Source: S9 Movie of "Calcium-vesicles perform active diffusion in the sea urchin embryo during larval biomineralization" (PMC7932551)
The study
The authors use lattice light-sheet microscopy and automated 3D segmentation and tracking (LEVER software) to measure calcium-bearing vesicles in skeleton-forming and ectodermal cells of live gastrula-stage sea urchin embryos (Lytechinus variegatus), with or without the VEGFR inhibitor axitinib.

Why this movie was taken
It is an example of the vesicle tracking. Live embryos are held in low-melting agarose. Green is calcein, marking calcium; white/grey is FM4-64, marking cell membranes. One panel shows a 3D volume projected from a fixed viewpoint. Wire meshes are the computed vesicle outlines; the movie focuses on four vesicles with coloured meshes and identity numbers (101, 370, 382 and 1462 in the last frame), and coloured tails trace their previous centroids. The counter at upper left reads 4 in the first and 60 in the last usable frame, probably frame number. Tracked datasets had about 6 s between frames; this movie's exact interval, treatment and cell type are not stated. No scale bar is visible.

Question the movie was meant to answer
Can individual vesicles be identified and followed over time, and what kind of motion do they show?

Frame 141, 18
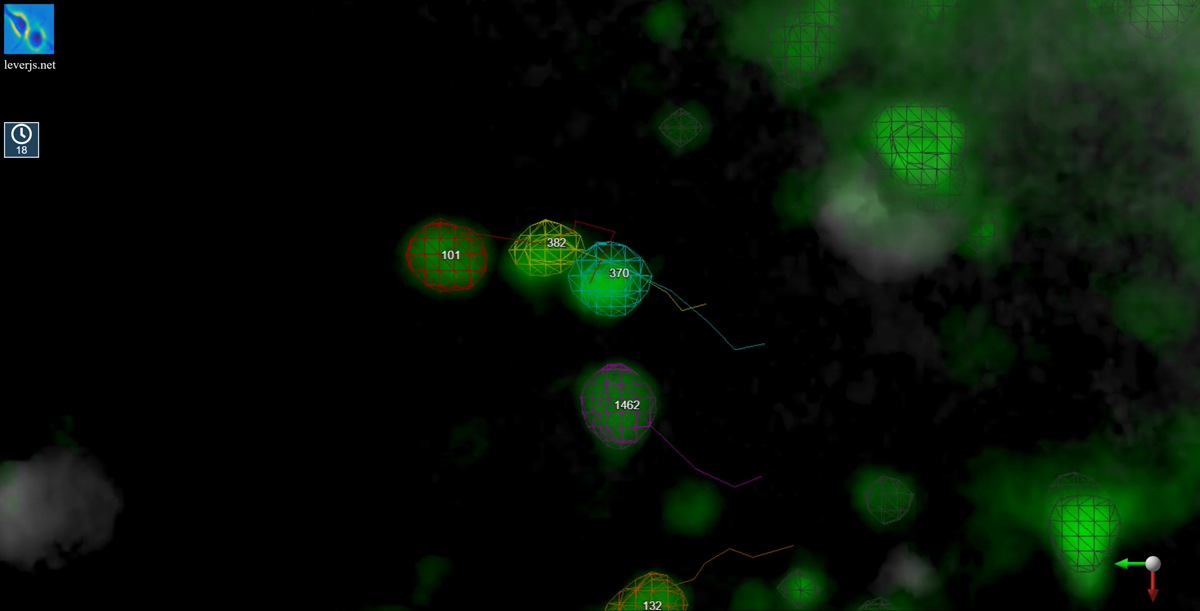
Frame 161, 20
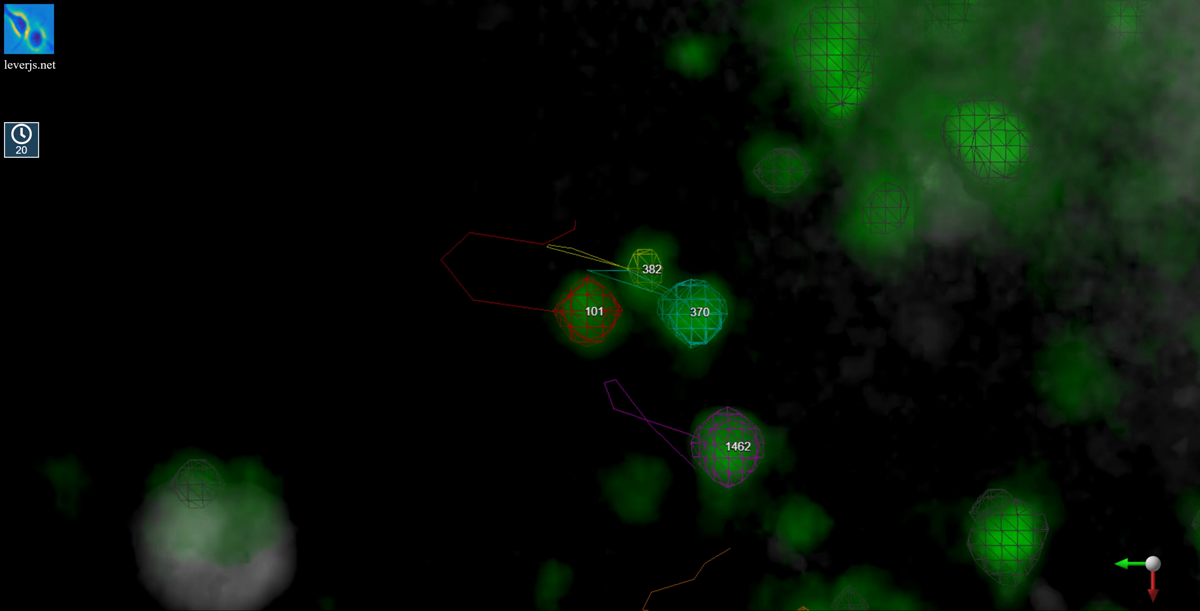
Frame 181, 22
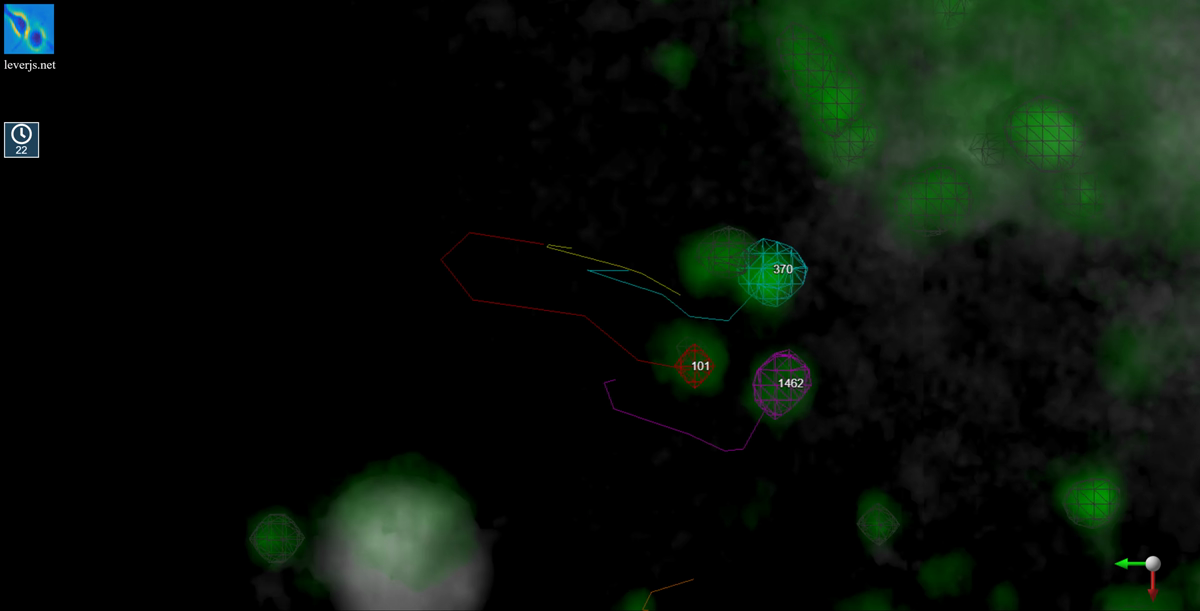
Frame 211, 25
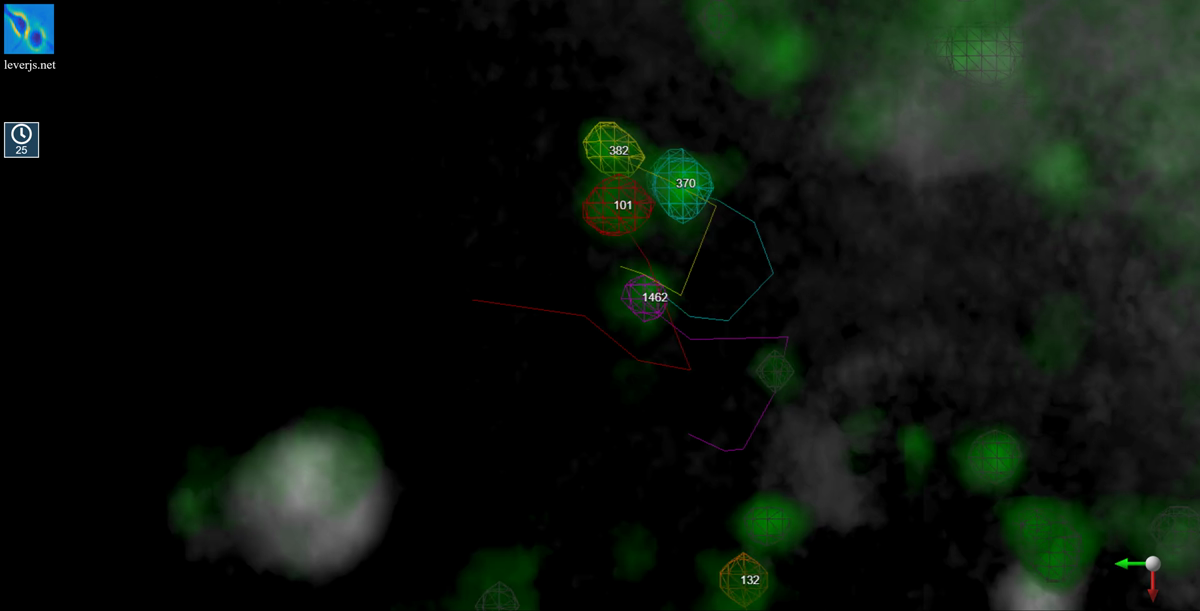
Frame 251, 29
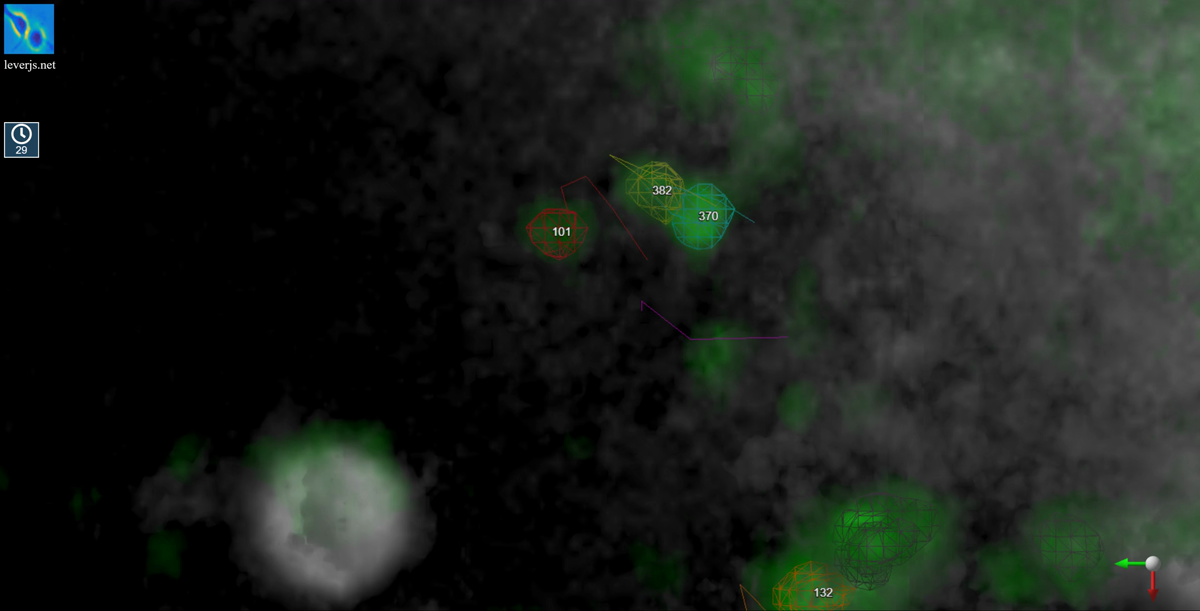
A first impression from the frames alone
The reversals act like compression of a deformable medium: displacement falls with distance along the drift, and one shortening persists. Seen: between clocks 18 and 22, rough contact-sheet positions along the drift give about 148 units for the large body, 104 for 101, 67-68 for 370 and 1462, and about 50 for the far bright vesicle, in their spatial order. The reversal at clocks 36-39 repeats the order (about 49, 28, 22, 23, near zero). The body-370 spacing drops by about a third at 18-22 and never returns to its old value, although it fluctuates. The 370-1462 axis turns little, so large in-plane rotation is unlikely. Perspective parallax should keep a fixed ratio between objects, yet from clock 9 to 18 the body and 370 move almost equally. Inference: cytoplasm or tissue is compressed or sheared against a more anchored region, with a partly lasting step. A tilt about an out-of-plane axis could look similar. The notes mention uneven motion, not this ordered, repeated gradient.

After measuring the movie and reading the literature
Vesicles shift together; compression is not shown
In one movie of a sea urchin embryo, calcium vesicles and a large membrane-rich body often shift the same way together, but the statistical link between drift and squeezing depends on that one body, so compression of the surrounding material is not shown.

The first reader saw vesicles lurching rightward, those at the left moving farthest, and read this as compression of a deformable medium. The decisive test needs 3D positions of all vesicles; this movie offers one 2D projection, so the cause stays untested.

The displacements are real. In one movie with five tracked objects, shifts over clocks 18-22 are about 390 pixels for the FM4-64-rich body (edge-estimated), 250 for vesicle 101, and 164 and 163 for 370 and 1462. The bright far vesicle moves about 125 (by eye). Body-370 distance falls from 649 to 479 and never regains its earlier minimum of 588.

Some evidence favours the reader. The left side leads in 13 of 17 larger steps (p 0.049), including 7 of 7 rightward ones, and the gradient at 19-22 survives removal of the body. Dropping any one vesicle does not weaken the overall relation with drift.

More speaks against it. That relation is weak (Spearman -0.34, p 0.04), is not significant without clocks 18-22 (-0.17, p 0.37), and vanishes without the body (-0.04, p 0.82; 10 of 16 steps). The body is leftmost, so losing it also shortens the baseline; the test cannot prove absence. Leftward drift shows it in only 6 of 10 steps. Step 18-19 has no gradient. The repeat at 36-39 is mainly one step, in which upper-right tissue also moves about 40 pixels. A uniformly strained medium should keep 101 at a fixed fraction between body and 370. It stays at 0.68-0.79 over 18-22, then falls to 0.33 at clock 36.

Tilt remains possible in part. A rigid rotation of 3-8 degrees fits 36-40 to about 7 pixels. The same model needs up to 43 degrees at 18-21, and leaves about 18 pixels in three of five windows. With depth free, this is weak evidence either way.

What remains is shared motion: body steps along x correlate with vesicles at 0.55-0.84, and upper-right tissue follows at 0.50-0.65. I infer cell, cytoplasm or sample movement with separate wandering. The source paper reports significant undirected motion, mobile cells and active diffusion; its speed and diffusion figures plot no relative displacement. Mixed flow and active diffusion is known in fly oocytes. No other opened movie could test repetition (0 of 3 usable). A brief strain at 19-22 is possible but not established.

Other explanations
1. Brief local compression or shear at clocks 19-22: about 18%. For: three successive steps with the same gradient, surviving removal of the body; 7 of 7 rightward steps left-leading; lasting shortening. Against: one clear event, none at 18-19, weaker repeat at 36-37, no relation to drift outside 18-22 or without the body, 101 later non-affine, possible blobs out of order.
2. Rigid rotation or tilt plus translation: about 15%, as full or part cause. For: 36-40 fits a 3D orthographic rotation of 3-8 degrees with sigma 6.9 px, so the proposer's refuting condition is plausibly met there. Against: 18-21 needs 20-43 degrees with sigma 10.7 px (raw rms 5.6, 11 degrees of freedom); 9-15, 15-21 and 18-25 give 18-19 px. Depths are free, so the test is weak in both directions.
3. Pure perspective parallax: about 2%. Body and 370 moved -298 and -237 over 9-18 but 387 and 164 over 18-22. My depth gauge failed.
4. Tracker label swaps: not separately measured; unlikely for 18-22, where labelled objects can be followed by eye, but possible elsewhere.

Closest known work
Nearest: PMC7932551 (source, opened): same movie and vesicles, active diffusion and mobile cells reported; inter-vesicle gradients and shared motion not analysed in what I read.
PMC5688094 (opened): fly oocyte vesicles combine flow-driven and active diffusive motion, correlated with the cytoplasmic actin mesh; same kind of motion, different cell, with an actin label.
PMC13008352 (opened): displacement falls with distance from AFM indentation in cultured cells; same form of gradient, but under applied stress.
PMC6125338 (opened): myosin-II affects vesicle fluctuations in fibroblasts, drift removed by registration; no strain gradient in passages read.
Left as new: only the measured shared x motion and lasting body-370 shortening in this one movie; no new mechanism.

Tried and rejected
Hue tracking of meshes jumped; first label matching failed on flat regions, replaced by a check. Mesh-line spacing as a depth gauge gave too few clear periods. Lower-right tissue matching was often low-scoring, so only upper-right windows were relied on. Simple in-plane rotation judged unlikely because dy does not vary steadily with x. A check failed on syntax, rerun as 36. My first claim that the gradient came mainly from the body and vesicle 101 is withdrawn: dropping 101 leaves it unchanged.

